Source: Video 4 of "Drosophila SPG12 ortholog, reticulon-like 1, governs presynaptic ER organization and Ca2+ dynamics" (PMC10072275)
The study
The authors remove Rtnl1, a fly counterpart of a human hereditary spastic paraplegia gene, and examine the endoplasmic reticulum (ER), calcium signals and transmission at neuromuscular junctions of dissected third-instar Drosophila larvae.

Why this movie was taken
It records a junction at rest, with no nerve stimulation, in a larva carrying the Rtnl1[18] mutant allele; Video 3 is the wild-type counterpart. Green is SynapGCaMP6f, a calcium sensor in the postsynaptic muscle membrane, brighter when calcium rises; it is used to detect spontaneous transmitter release from the neuron. Magenta is tdTom::Sec61β, an ER membrane marker expressed in the Type Is motor neuron. Such recordings were made on muscle 1, Type Is terminals, segments A4-A6, by live widefield microscopy in saline with 1 mM glutamate to limit muscle contraction. Single panel; the printed clock runs from 00:00 to 00:19 (seconds). Scale bar 10 µm.

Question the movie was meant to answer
Without stimulation, does postsynaptic calcium fluorescence change in this mutant, and if so where, how often and by how much?

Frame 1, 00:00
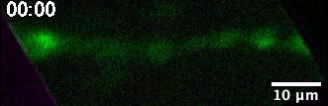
A motor neuron terminal lies on a larval body-wall muscle, its boutons strung along a branch like beads. Each bouton holds many active zones facing clusters of glutamate receptors in the muscle. When a synaptic vesicle fuses, glutamate opens these receptors and calcium enters the muscle locally, so SynapGCaMP6f should brighten opposite the release site. Even without action potentials, single vesicles fuse at random, and at fly junctions such events typically give brief flashes confined to a small patch.

The neuron's ER, a tubular network that Rtnl1 helps to shape, runs into the terminal and can take up and release calcium. Losing Rtnl1 could therefore alter release, and this resting recording tests whether spontaneous events still occur. The 1 mM glutamate in the bath probably desensitizes some receptors, which could hide small events.

At the start, the muscle's sensor outlines a chain of dim postsynaptic patches, with one much brighter patch at one end and moderately bright ones toward the other. The bright patch may be a release event in progress, or simply a site with more sensor-bearing membrane or in better focus; only its later rise or fall can decide. Sec61β is barely detectable along the terminal, so this frame says little about the ER.

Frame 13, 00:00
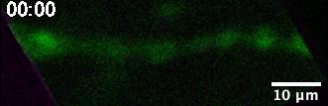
Calcium is probably being cleared from the muscle beneath the brightest bouton, after a vesicle fused there just before recording began. Within about a quarter of a second the SynapGCaMP6f signal in the core of that patch falls by roughly a fifth, without a rebound, while the rest of the bouton falls by about a tenth. That favours the first note's suggestion of a release event in progress: once the glutamate receptors close, pumps, exchangers and buffers in the muscle would lower calcium, and GCaMP6f typically takes a few hundred milliseconds to dim as it lets go of calcium. The rise was not recorded, so this remains an inference.

Elsewhere along the branch the signal falls by a tenth or less, so bleaching could explain part of the fall but probably not all of it. The only rise on the branch is a faint spot just beyond the large bouton, at the field's edge. The patch is still the brightest on the branch, so it either has not reached rest or simply carries more sensor-bearing membrane.

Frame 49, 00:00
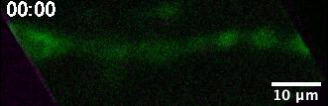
Vesicles probably fuse at two far-end boutons within this fraction of a second, so spontaneous release appears to persist in the mutant. Near the far end of the branch, one bouton's postsynaptic signal becomes stronger and rounder, peaks around 0.6 s, then fades to a dim ring. As it fades, its inner neighbour brightens over about 0.2 s into a compact spot, half as bright again as before, and is still bright now. These staggered, local changes fit independent single-vesicle events better than a nerve impulse, which would typically raise calcium along many boutons together. The inner bouton's signal rises for several micrometres around the spot rather than being drawn in from its surroundings, so focus alone explains it poorly.

Beneath the originally brightest bouton, calcium keeps falling in the core, which levels off after about 0.6 s as expected of a decaying release event. Its outer upper margin brightens again in the last 0.4 s, leaving an arc around a darker centre. The arc is therefore probably not only what remains of the first event but a smaller release at another site in the same bouton. The small spot beyond the bouton also rises and stays raised. The middle boutons stay dim, and Sec61β remains too faint to relate these sites to the ER.

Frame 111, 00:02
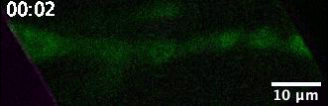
Calcium is returning to rest beneath the bouton that brightened last: its compact postsynaptic spot fades into the diffuse branch signal within about a second, with no matching fall in its outer neighbour. This local decline fits the end of a single-vesicle event, once receptors close and the muscle clears calcium. The same site then becomes compact again by 00:02, as does the outermost bouton. Both could be new releases, but a middle bouton also sharpens into a faint ring, so a small focus change or muscle movement may explain part of this.

The large bouton at the opposite end loses its bright arc, flickers weakly and settles into a more even, dimmer signal. Its decline has now lasted about two seconds, long for one GCaMP6f transient, so the earlier single-release explanation looks less secure: repeated small releases, bleaching or defocus may contribute. No branch-wide rise appears, consistent with the absence of a nerve impulse.

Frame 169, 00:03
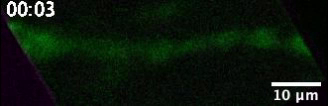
Transmitter is probably being released at separate moments from different boutons. The inner neighbour near the far end gives the strongest far-end event so far: its compact postsynaptic SynapGCaMP6f spot roughly doubles, peaks near 2.5 s and fades into the branch by 00:03. As it fades, the bouton just outside it fills in slightly from a dim ring. This reverses the order seen earlier, which argues against a signal spreading in one fixed direction and fits independent vesicle fusions. Around the inner bouton the signal rises over several micrometres, so a mere sharpening of focus is unlikely.

The large bouton at the opposite end gains a bright spot at its outer lower margin, which roughly doubles, stays up for most of a second and fades. A broader patch then brightens nearer its centre, while the small spot beyond the bouton, at the field's edge, is also rising. These separate positions support repeated small releases from different active zones, and its signal is no longer simply declining. At the very end a small spot appears on the thin stretch between the middle bouton and the far-end pair. These staggered sites do not rise together, so no nerve impulse is apparent.

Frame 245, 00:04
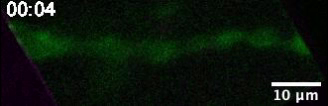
Transmitter release probably continues as separate events at several sites. Just beyond the large bouton, at the field's edge, postsynaptic SynapGCaMP6f in a small separate spot nearly doubles by 3.7 s and fades within about half a second. A patch in the upper part of the large bouton peaks at almost the same moment but outlasts it, tightens into a compact spot, then dims by the end of the interval. The two rises overlap but decay at different times, as expected if separate sites release vesicles and the muscle clears calcium locally.

Near the opposite end, the outer bouton of the pair and the edge portion peak around 3.8 to 4.0 s and relax, and the inner bouton rises later, near 4.6 s, and has partly faded by now. The bouton next to the large one also gains a small spot on its upper side near 4.0 s, which fades only slowly. Several sites thus rise within about 0.4 s, but the middle and inner boutons stay out, so there is still no sign of a nerve impulse. Coincidence among independent fusions is the simplest explanation.

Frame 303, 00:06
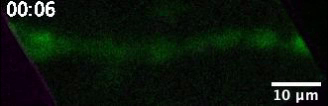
Spontaneous release probably continues at both ends of the branch, with one site in the large bouton apparently active more than once. There, postsynaptic SynapGCaMP6f builds into a compact spot over a few tenths of a second and holds briefly. It then dims, partly recovers, and spreads into a broader bright patch by 00:06. The bouton's lower part changes much less, so calcium probably enters near one active zone or a small group of them. A sensor-rich fold moving in and out of focus could also recur in one place.

In the pair near the opposite end, a brief spot appears near 5.1 s where the inner bouton borders the outer one and fades. The outer bouton stays dim until it rises to a bright spot at 5.8 s, already declining at 00:06. The gap between the two favours separate releases. The terminal portion beyond them, at the field's edge, also brightens and is still bright. The middle boutons show only small changes, so a nerve impulse remains unlikely.

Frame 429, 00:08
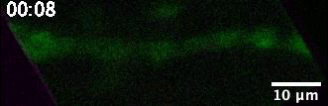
Spontaneous release probably keeps one region of the large bouton active for about two seconds. Beneath its upper part, postsynaptic SynapGCaMP6f is raised throughout, strongest around 7.5 s, then fades unevenly; a compact patch there is still visible at 00:08. Such a plateau is long for one vesicle event, so several fusions at neighbouring active zones are more likely, followed by calcium clearance in the muscle. Late in the plateau, the lower side facing the branch brightens briefly, perhaps a smaller release elsewhere.

At the far end, the outer bouton of the pair brightens twice, near 7.4 s and more strongly near 8.3 s. The second spot rises within about 0.2 s to roughly 70% above its earlier level and halves again in about 0.4 s, and the signal also rises for several micrometres around it. That time course fits a release event, although the terminal portion at the edge declines meanwhile. A separate patch off the branch, perhaps a neighbouring bouton, brightens gradually; such a slow rise could reflect muscle movement. The middle boutons show no clear transient.

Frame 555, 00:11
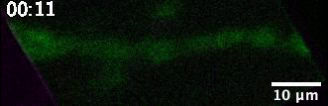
The large bouton probably shifts release from its upper region to its lower margin before the upper region resumes. The compact postsynaptic SynapGCaMP6f patch above dissolves into an even signal by about 00:09 as the muscle clears calcium. The outer lower margin then rises by about 45% near 9.4 s and stays raised for about a second, long for one vesicle event. By 00:11 the upper patch is modestly back. However, two patches beside the branch also sharpen at 00:11, one having nearly vanished beforehand, so returning focus could explain part of this.

A spot on the thin stretch between the large bouton and its neighbour rises within about 0.2 s near 9.3 s, by over half, and fades over the next second, probably release from a small varicosity there. At the far end, the outer bouton dims while the edge portion peaks near 9.7 s and the inner bouton near 10.2 s. The inner bouton then fades and the outer partly recovers. The middle bouton stays dim, with no branch-wide rise, and Sec61β remains too faint to show any ER change.

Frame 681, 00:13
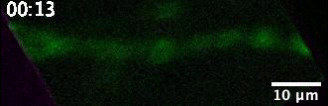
The large bouton probably keeps releasing transmitter, but from shifting sites rather than only its upper region. Postsynaptic SynapGCaMP6f dips there, then within a few tenths of a second rises to a bright spot on the side facing the branch. This gives way to weaker signal along the upper margin and, near 12.6 s, a brief rise at the lower margin, and by 00:13 to a compact spot where the bouton narrows into the branch. Several active zones releasing in turn would explain this, which weakens my idea of a fixed, more active upper group.

The middle bouton becomes rounder and brighter from about 00:12, its upper side gaining roughly 60% within half a second, and stays so. Its lack of decay fits repeated release better than a single vesicle event; better focus is possible, especially as the patch on one side of the branch fades meanwhile. At the far end, the edge portion gives a brief event, rising by about half and halving again within about 0.2 s of its peak near 11.8 s, then dims and recovers. A small spot on the stretch beyond the middle bouton flashes near 13.0 s, and the outer bouton brightens late. These rises remain staggered, not branch-wide.

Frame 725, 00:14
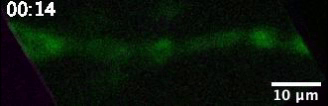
The muscle beneath the large bouton holds a raised SynapGCaMP6f signal where the bouton narrows into the branch, and this spot persists for about a second instead of decaying. It strengthens a little and, by 00:14, broadens along the upper margin. A single vesicle event should have faded by now, so either vesicles keep fusing at neighbouring active zones or the sensor-rich folded muscle membrane has settled into focus here. This persistence weakens my last note's picture of release hopping quickly from site to site.

In the middle bouton the signal varies between a ring and a compact spot, ending concentrated on its upper side. Near the far end, the outer bouton of the pair brightens gradually by about a quarter and stays bright. These three sites, spread over some 40 µm of the branch, thus hold or build slow rises over the same second. That could be coincidence among busy sites, but a gradual change in focus would also raise them together. The edge portion dims and partly recovers meanwhile, and no abrupt branch-wide rise suggests a nerve impulse.

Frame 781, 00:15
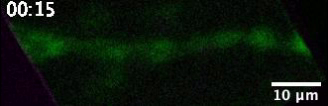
The large bouton probably releases a vesicle from its outer upper margin, giving one of the more event-like transients so far. Postsynaptic SynapGCaMP6f there rises from the bouton's diffuse signal to a compact spot, at least half as bright again, within about 0.2 s around 00:15, then halves in about 0.3 s, as expected if receptors open briefly and the muscle then clears calcium. The spot at the bouton's narrow end behaves differently: it weakens slightly as the margin brightens, then returns and is still present. Its persistence fits sensor-rich membrane or repeated fusions better than one event. Total signal rises for some distance around the margin spot, so a tilt that merely sharpened it is unlikely to be the whole cause.

Near the far end, the outer bouton of the pair fades gradually after an early peak, while its inner neighbour strengthens unevenly and the edge portion brightens. The rounder middle bouton spreads and dims a little. Late on, the next bouton toward the large one brightens together with the patch beside the branch, which suggests a focus change there. Nothing rises branch-wide.

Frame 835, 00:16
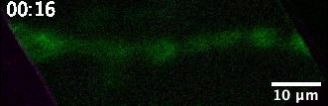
Release probably spreads from the large bouton's narrow end along its upper side. The long-lived SynapGCaMP6f spot at the narrow end joins the upper margin in an arc around a darker centre. The narrow end then dims by only about a tenth, so it remains raised, while a compact patch appears nearer the upper middle by 00:16. The slow weakening fits a run of fusions becoming less frequent, although a sensor-rich fold leaving focus could look similar.

The middle bouton becomes rounder and brighter by about a fifth within a few tenths of a second, peaks near 16.2 s and begins to fade, while its neighbour toward the large bouton dims together with the patch beside the branch. That paired dimming again suggests muscle movement there. Near the far end, a brief spot appears on the outer bouton's upper side near 16.0 s, and the inner bouton rises near 16.2 s and fades within about half a second, both more like brief release events. Another spot brightens on the thin stretch beyond the middle bouton near 16.6 s. No branch-wide rise occurs.

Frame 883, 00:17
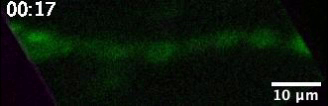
Transmitter release probably gathers along the upper side of the large bouton. The compact postsynaptic SynapGCaMP6f patch there first blurs within about 0.2 s. A band along the upper margin then brightens over more than half a second, to nearly half above its starting level, and is still close to its peak at 00:17. One vesicle should give a faster rise, so several fusions at neighbouring active zones fit better. A fold of sensor-rich membrane tilting into focus could look the same, especially as the narrow end dims meanwhile. This region has now brightened repeatedly, which partly revives the idea of a more active upper group. The small spot just beyond the bouton, at the field's edge, also brightens late.

The middle bouton changes little, while its neighbour toward the large bouton briefly sharpens with the patch beside the branch, again suggesting movement. Near the far end, the inner bouton emerges from the diffuse branch signal late on and the edge portion strengthens, too recently to judge their decay. Nothing rises branch-wide.

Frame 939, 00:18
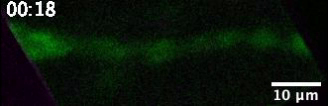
The muscle beneath the large bouton probably takes in calcium over a wider area late in this interval, after a long-lasting rise on its upper side. The SynapGCaMP6f band there stays compact for most of a second. Over the last 0.3 to 0.4 s it loses its sharp edge while signal builds at the narrow end, by nearly half, and along the lower margin, until most of the bouton is bright. The lower margin lies apart from the band, so fusions at additional active zones fit better than calcium diffusing outward from one site. A wider rise with a blurrier peak could also come from the muscle shifting in focus.

Near the far end, the edge portion rises within about 0.2 s, peaks near 17.9 s and is the clearest event here; the inner bouton and then the outer one peak over the next 0.3 s, and all fade. Signal rises for several micrometres around the edge and outer sites, so refocusing alone explains these rises poorly. Their near-coincidence may be chance or partly movement. The large bouton brightens as they dim, so no nerve impulse is apparent.

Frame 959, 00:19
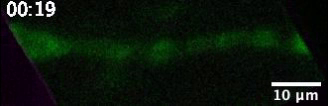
Calcium probably falls along the upper side of the large bouton while a rise at its narrow end peaks and begins to fade more slowly. Over roughly 0.4 s, the postsynaptic SynapGCaMP6f band shifts from the upper margin into an arc, then fades by about a third to leave a modest spot at the narrow end. The wider rise in my last note therefore does not last. Fusions ending at one group of active zones while another stays active would explain this, but so would the muscle tilting. The spot lies where the signal persisted around 00:13 to 00:15, so this region recurs rather than being new.

The middle bouton's upper side reaches the top of a brief rise at about 18.9 s and starts to decline, as a release event would. The terminal portion at the far edge strengthens gradually and is still bright, while a faint patch off the branch emerges over the same period, which hints at movement. No impulse-like rise spreads along the branch, and Sec61β stays too faint to show the ER's role.

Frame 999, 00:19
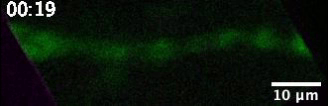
The neuron probably releases transmitter at two places almost at once: the large bouton's outer lower margin and the next bouton along the branch. In the next bouton, postsynaptic SynapGCaMP6f rises to a compact spot within about 0.25 s, nearly doubling, then loses more than half of that rise by the end. This is one of the clearest transients in the recording. The signal rises over about 3 µm around the spot, and the patch beside the branch brightens only slightly, so focus or tilt explains this poorly. A brief calcium entry followed by clearance fits better.

The margin spot rises on the same timescale and fades over a few tenths of a second. The narrow-end spot outlasts it, spreads into an arc and settles into nearly even signal, so the activity I described there partly subsides. The inner bouton near the far end sharpens as the middle bouton dips and recovers; some movement could contribute to these smaller changes.

The edge portion stays bright without clear decay. The recording ends with no branch-wide, impulse-like rise.

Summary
At this junction, motor neuron boutons release glutamate onto muscle receptors; calcium enters and SynapGCaMP6f brightens opposite the release site, then dims as the muscle clears calcium. Without stimulation, the mutant terminal showed many local, staggered rises and no impulse-like rise along the whole branch. The large bouton began with the brightest patch at 00:00, whose core faded over about two seconds, probably after release that preceded the recording. Its upper side brightened repeatedly (about 00:03-00:08, 00:11, 00:16-00:18), its lower margin near 00:03, 00:09 and 00:19, and its narrow end stayed raised around 00:13-00:16. Clear brief transients occurred at the inner far-end bouton near 2.5 s, the spot beyond the large bouton near 3.7 s, the outer far-end bouton near 8.3 s, the large bouton's margin near 15.0 s, the edge portion near 17.9 s and the bouton next to the large one near 19.4 s. Typical brief rises took about 0.2 s and halved in about 0.3 s, close to the stimulated responses in Video 2 of the same mutant (about 0.2 s to peak, half-decay 0.36 s). Spontaneous release therefore very probably persists, while slower, longer rises remain open to focus changes. Sec61β was too faint to show how the ER behaved.

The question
Largely yes for this one junction. Where: postsynaptic fluorescence changes at rest beneath every bouton and at small sites on the stretches between them. How often: across 18 sites, about 35 separate brief rises (under a second, at least 40% above the local resting level) occurred in 20 s, against 6 comparable brief dips; a stricter 70% cut-off, applied over the whole branch, gave 24 rises and 2 dips. The number depends on the cut-off, and overlapping or long rises cannot be split into single vesicles. How much: brief rises were mostly 40-100% above the local resting level, median about 60%, in a display-scaled movie; the initial fall was larger, but its peak was not recorded. For comparison, averaged single-vesicle SynapGCaMP6f signals elsewhere rose by about 27% and decayed with a time constant near 0.1 s (PMC12224541), so some rises here may contain several vesicles, although imaging conditions differ. The wild-type recording (Video 3) also shows local resting transients, but its muscle moves enough that counts from the two movies cannot be compared. Whether Rtnl1 loss alters release needs many motion-corrected recordings.

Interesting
1. The large bouton's upper side brightened repeatedly. Its active zones may release more often, or sensor-rich membrane may tilt through focus. Low to moderate confidence. Mapping motion-corrected events onto Bruchpilot-labelled active zones, with a calcium-insensitive postsynaptic marker, would separate these.

2. Some rises lasted a second or more, although even nerve-evoked responses in the same mutant halve in about 0.36 s. Clustered fusions, slow calcium clearance in the muscle, or defocus could produce this. The narrow end, middle bouton and outer far-end bouton held such rises together around 00:13-00:16, which makes a shared cause such as slow focus drift plausible. Low confidence. Faster imaging with simultaneous electrophysiology would show whether miniature potentials cluster during each rise; blocking glutamate receptors should abolish rises that depend on release.

3. The brief events were no more clustered in time than chance would give, and the far-end pair, which looked as if it alternated, showed no correlation over the recording. Independent vesicle fusions at separate sites explain this best. Moderate confidence from one junction. Cross-correlating event times across many larvae of both genotypes would test whether losing Rtnl1 changes this independence.

